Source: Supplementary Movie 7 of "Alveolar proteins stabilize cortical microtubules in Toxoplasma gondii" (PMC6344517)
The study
GAPM1a is a membrane protein of the alveoli, flattened vesicles beneath the parasite's plasma membrane that form part of the inner membrane complex (IMC). The authors tag it with an auxin-inducible degron (AID), so that adding auxin (IAA) makes the parasite degrade it, and test what this does to the parasite.

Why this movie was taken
It is the untreated control (no IAA) for a matching IAA movie. Live tachyzoites grow in a vacuole inside human foreskin fibroblasts. Left panel: fluorescence, with GAPM1a-mNeonGreen-AID (taken to be green) and mTagRFP-T-TubA1, a tubulin marker (taken to be magenta); the movie's legend does not state the colours. Right panel: greyscale, apparently transmitted light of the same field (not described). One frame every 7 min; printed clock 0 to 175 min. The scale bar is probably 5 µm, as in the related figure. The paper's text and its movie list disagree on which figure panel this movie belongs to.

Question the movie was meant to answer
Without IAA, do the shape and length of the parasites, their arrangement in the vacuole, or the two fluorescent signals change over about three hours?

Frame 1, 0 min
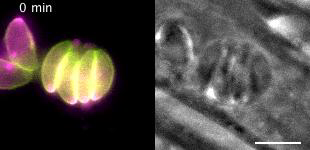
These *Toxoplasma* tachyzoites live inside a human fibroblast, sheltered in a parasitophorous vacuole where they multiply by building daughters inside each mother. Each crescent-shaped cell is held by its pellicle: plasma membrane, the alveoli beneath it, an alveolin protein meshwork, and 22 subpellicular microtubules that, in other work, run from the apical polar ring about two-thirds of the way back. GAPM1a spans the alveolar membrane, so it could couple these layers. The matching auxin movie removes it to ask whether the cytoskeleton still holds; here, without auxin, it should remain.

At the start, the main vacuole holds at least four elongated, intact parasites packed side by side with their apical ends the same way. Tubulin concentrates at those tips, as expected of the tubulin-rich conoid, while GAPM1a outlines the cells and dominates toward their basal ends, fitting microtubules that stop short. GAPM1a looks strongest where neighbours touch, probably because two pellicles overlap there, rather than from local enrichment.

Two parasites in an adjacent group show relatively more tubulin signal and bright internal spots, possibly spindle poles or early daughter structures; one frame cannot decide. Small tubulin-positive bodies behind the main group's basal ends are also unidentified.

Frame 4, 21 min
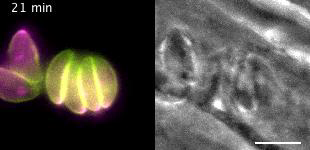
The parasites keep their shape while the vacuole shifts around them. Within the first 7 min the neighbours in the main group re-angle, their apical tips swinging away from the adjacent group, and by 21 min they have settled only partly back. Each remains a smooth, full-length cell with its tip pointing the same way, so the pellicle tolerates this movement without buckling. The vacuole probably rolled slightly or was pushed by the host cytoplasm; active parasite movement is possible but not shown.

GAPM1a still lines the cells and their contacts, and tubulin still caps the tips, as expected when the degron is not triggered. The tubulin-positive bodies behind the basal ends fade by 7 min and are then lost, perhaps carried out of focus by the same roll.

In the adjacent pair, the compact tubulin spots give way to broader, fainter patches by 21 min. Early daughter scaffolds could look like this, but so could a focus change, and no daughter outline is visible yet.

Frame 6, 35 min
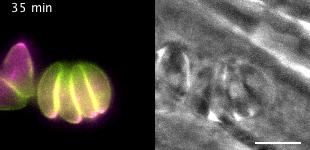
The main group keeps its form while its fan of cells shifts slightly: over 14 min the contact farthest from the adjacent pair tilts by about 6°, tips away from the pair, while the nearest contact barely turns. Over the same time the adjacent pair's shared contact turns about 12° in the opposite sense. No turn of the whole field could do both, so the two groups reorient separately, probably carried passively by the host rather than by each parasite moving for itself. Much of the larger displacement is shared by both groups and nearby host structures, so it is probably host-cell or stage drift.

No cell shortens, rounds up or buckles. GAPM1a still follows the outlines and contacts, and tubulin still caps the tips, so without auxin the pellicle looks intact.

In the adjacent pair, the upper cell's internal tubulin patch remains diffuse, and the outermost parasite of the main group, farthest from that pair, keeps the faint central patch it has had from the start. These may mark spindle poles or early daughter scaffolds, but no GAPM1a-lined bud surrounds them, so division remains a guess.

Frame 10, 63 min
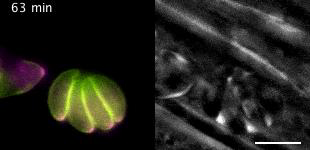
The neighbouring parasite swings round while the main group barely turns, so the two sets of cells probably occupy separate vacuoles that can turn independently. The turn starts slowly: the neighbour's contact with its partner steepens by roughly 10° between 35 and 49 min and about 15° more by 56. By 63 min the neighbour has turned through most of a right angle, its tubulin-capped tip now facing the main group. Its refractile edge in transmitted light turns with it, and the partner's contact slips out at the edge of the field. Host-cell forces probably drive this, though parasite movement cannot be excluded. Shared drift cannot explain it.

The main group fans open: the angle between its outer contacts grows from about 25° to over 40° by 49 min and stays near 40°, without any parasite buckling or shortening. GAPM1a remains along contacts and outlines. At 63 min tubulin fades more than GAPM1a in the main group, whereas both fade together in the neighbour; tubulin still marks the tips, so bleaching or focus is likelier than microtubule loss.

The neighbour's tubulin spot sharpens at 42 to 49 min, then blurs during the roll. No bud outline forms, so division remains unsupported.

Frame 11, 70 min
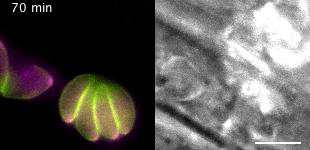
The parasites stay intact while the main vacuole swings back. All three contacts between neighbours rotate together by a little over 10°, bringing the tips toward the adjacent group and reversing the earlier direction, while the fan between them stays equally open. A back-and-forth pivot without bending fits a vacuole rocking passively in the host better than steady, parasite-driven movement. Both groups also move about 1 µm the same way, as does the round edge around the neighbour in transmitted light, so that part is shared drift.

The same drift brings the neighbour's partner back into view, pressed against its basal side along a GAPM1a-bright contact. That contact has turned in the same sense as the neighbour, so the pair rotated together, as cells sharing one vacuole would. The neighbour keeps its new orientation.

GAPM1a remains along outlines and contacts, and tubulin, which had dipped at 63 min, brightens again in both groups and still caps the tips, so the dip was probably focus or exposure rather than microtubule loss. No bud outline appears. The large bright shapes in transmitted light have no fluorescent counterpart; something passing overhead or altered focus is likelier than a response of the parasites.

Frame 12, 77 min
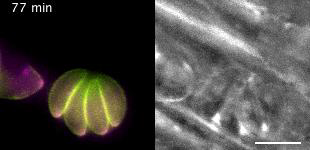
The parasites hold their form while the main vacuole turns a few degrees further in the direction it took at 70 min. Its apical tips move slightly more than its basal ends toward the neighbouring group, and all four cells stay full-length, smooth and pressed together. Most of the roughly 1 µm displacement is shared with the neighbour, so it is again drift, which also carries the partner's contact out of view. GAPM1a persists along the outlines and contacts and tubulin at the tips, as expected with the degron untriggered.

The neighbour's diffuse tubulin patch tightens into a compact spot near one side. A spindle pole or early daughter scaffold is possible, but this spot has sharpened and blurred before, and no bud outline surrounds it.

In transmitted light, the large bright shapes vanish within one interval, fitting a passing object or focus better than a parasite response. Refractile points still mark the clefts between neighbouring tips, probably vacuole space. The cleft nearest the neighbour has held one since the start, and all three have been marked since about 56 min, as the fan opened.

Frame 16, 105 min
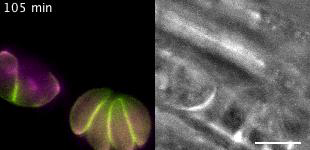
The two vacuoles drift apart while the parasites inside stay intact, which supports the view that they are separate compartments. Until 91 min both groups move mostly together, probably host or stage drift. From 91 to 98 min they move oppositely along the parasites' long axis, and by 105 min they are about 1.5 µm further apart. Host-cytoplasm remodelling or pulling probably explains this; the main group's contacts barely rotate and its neighbours stay apposed. The small refractile point beside its first tip travels with it, favouring vacuole space between tips.

The neighbour's partner is now largely in view, its tubulin-lined tip diverging from the neighbour's while their basal flanks meet along a GAPM1a-rich contact, so this pair is spread like a partial rosette.

The outermost main-group parasite nearest that pair keeps its length; the middle tips have left the field, so those lengths cannot be judged. GAPM1a dims slightly but stays in place, more like bleaching or focus than degradation. The neighbour's tubulin spot blurs by 84 min and returns as a broader patch by 98 to 105 min, and the partner now shows one too. Neither has a bud outline, so division remains unsupported.

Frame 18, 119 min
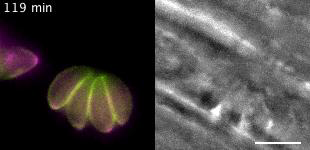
The main group stays intact, and the middle parasites whose tips had left the field can be judged again. All four are full-length, smooth-sided cells with basal ends gathered together and apical tips splayed, so without auxin the pellicle still holds their shape at about two hours. The return comes mostly from drift of the whole field, which reverses after 112 min and carries host structures too. Within the group, the contact nearest the neighbour turns by up to 10° while the farthest barely moves, so the fan opens slightly further.

Refractile points occupy all three clefts between tips, strengthening the earlier reading of vacuole space there.

The neighbour changes more in profile: its blunt tip appears conical by 112 min, with tubulin concentrated at the point, while its refractile crescent vanishes and its contact with the partner blurs. A roll or focus shift exposing the conoid end probably explains this better than remodelling. The partner, nearly whole in view at 112 min, is an intact, tubulin-capped cell with an internal tubulin patch of its own, and then drifts out of view.

GAPM1a persists at contacts and basal ends. Neither internal tubulin patch has a bud outline.

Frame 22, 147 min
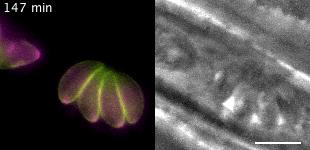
The two vacuoles move about another 1 µm apart, extending the separation seen near 100 min, while the parasites inside barely change. Most of this opens between 126 and 140 min, on top of a shared sweep of the field that reverses after 133 min. Only the difference between the groups is therefore likely to be real displacement, probably by the host cytoplasm.

The main group's four cells remain full-length and apposed, with basal ends gathered and tips splayed. Their contacts turn only slightly, so the pellicles still hold their shape as the vacuole is carried along.

The sweep brings the neighbour's partner back into view at the field edge by 126 min and further by 133: a slender, tubulin-rich cell whose GAPM1a-bright basal contact forms a V with the neighbour. This supports the partial-rosette reading before it drifts out again.

Refractile points stay in the three clefts, looking crisper as the focus changes. GAPM1a persists along contacts, tubulin marks the tips, and the neighbour's internal patch still lacks a bud outline.

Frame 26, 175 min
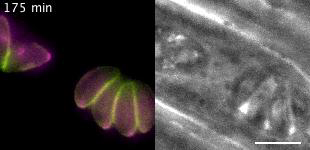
At the end of nearly three hours without auxin, the parasites still have their elongated form, consistent with a pellicle that keeps supporting the cells. In the main vacuole, three cells remain full-length and smooth; the outermost is now clipped by the field edge, so its length cannot be judged. Drift carries both groups the same way until about 161 min, but the main group travels further, widening the gap by roughly 0.6 µm. Between 168 and 175 min its contacts swing several degrees together, bringing the tips toward the neighbour, another passive-looking rock.

The drift returns the neighbour's partner by 161 min, the two still joined basally along a GAPM1a-rich contact with tubulin-capped tips spread apart. The neighbour's internal tubulin spot persists without a bud outline. Since tachyzoite cycles take roughly 6–8 h in other work, lack of visible budding here need not mean arrest. GAPM1a's persistence at contacts and outlines fits an untriggered degron.

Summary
*Toxoplasma* tachyzoites keep their elongated form with a pellicle in which alveoli, an alveolin meshwork and subpellicular microtubules support the plasma membrane. GAPM1a lies in the alveolar membrane, where it could link these layers. Without auxin, two neighbouring parasite groups, probably in separate vacuoles, stayed intact for 175 min. GAPM1a marked outlines and contacts throughout, and tubulin capped the apical tips.

Position and packing changed more than cell form. The main group's four parasites began nearly parallel. Their outer contacts diverged by about 15° at 0 min, 25° at 35 min and 45° at 77 min, then by 50–60° from 119 min on, so the cells fanned out from gathered basal ends while the group also rocked back and forth. The neighbouring pair turned together: slowly at first, in the opposite sense to the main group at 21–35 min, then through most of a right angle, mainly at 56–63 min. The groups moved apart after 91 min, beyond the shared drift. No daughter outline appeared.

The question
Shape and length changed little without IAA. The outermost parasite nearest the neighbouring group measures about 5.7 µm at both 0 and 175 min, if the bar is 5 µm, and no main-group cell visibly rounds or buckles. Arrangement did change: the main group opened into a fan (0, 35, 77 min) that persisted (119, 175 min), and the neighbouring pair reoriented. The signals kept their distribution but not their brightness. In the main group tubulin dimmed mostly in the first hour and then held steady, while GAPM1a dimmed throughout. GAPM1a fades similarly in the paper's other untreated movie (Supplementary Movie 9), whereas in the IAA movie (Supplementary Movie 8) it falls to about a quarter within an hour while tubulin stays and the cells visibly shorten. The dimming here therefore fits bleaching or focus better than degradation.

The movie answers clearly for main-group shape and signal location, partly for arrangement because tilt may contribute, and only partly for signal amount and for cells clipped by the field. It cannot show GAPM1a's function without the IAA movie.

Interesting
First, the fan opens while basal ends stay gathered. Basal tethering could allow this as the vacuole grows; in other work daughters stay attached at their basal poles to a central residual body (PMC6785269). I am fairly sure of the opening and unsure of its cause. Three-dimensional imaging would exclude tilt; labelling the residual body or cutting the basal connection with a laser would test tethering.

Second, both cells of the neighbouring pair have several times more tubulin signal relative to GAPM1a than the main group, and each shows an internal tubulin spot. This could reflect cell-cycle stage, expression or depth. Spindle microtubules are reported only during division (PMC9600614), so a spot that keeps returning for 175 min without a bud is hard to explain by a spindle alone. The difference is clear, the meaning uncertain. Centrin and IMC1 or IMC3 markers, followed through a whole cycle with z-stacks, would identify spindle poles or early daughters.

Third, the groups turn independently and separate, suggesting that host forces move individual vacuoles. Relative motion is convincing, but separate vacuoles and a host cause are only probable. A vacuole-membrane marker, labelled host cytoskeleton, and comparison of host-selective cytoskeletal disruption with non-motile parasites could distinguish host forces from parasite movement.

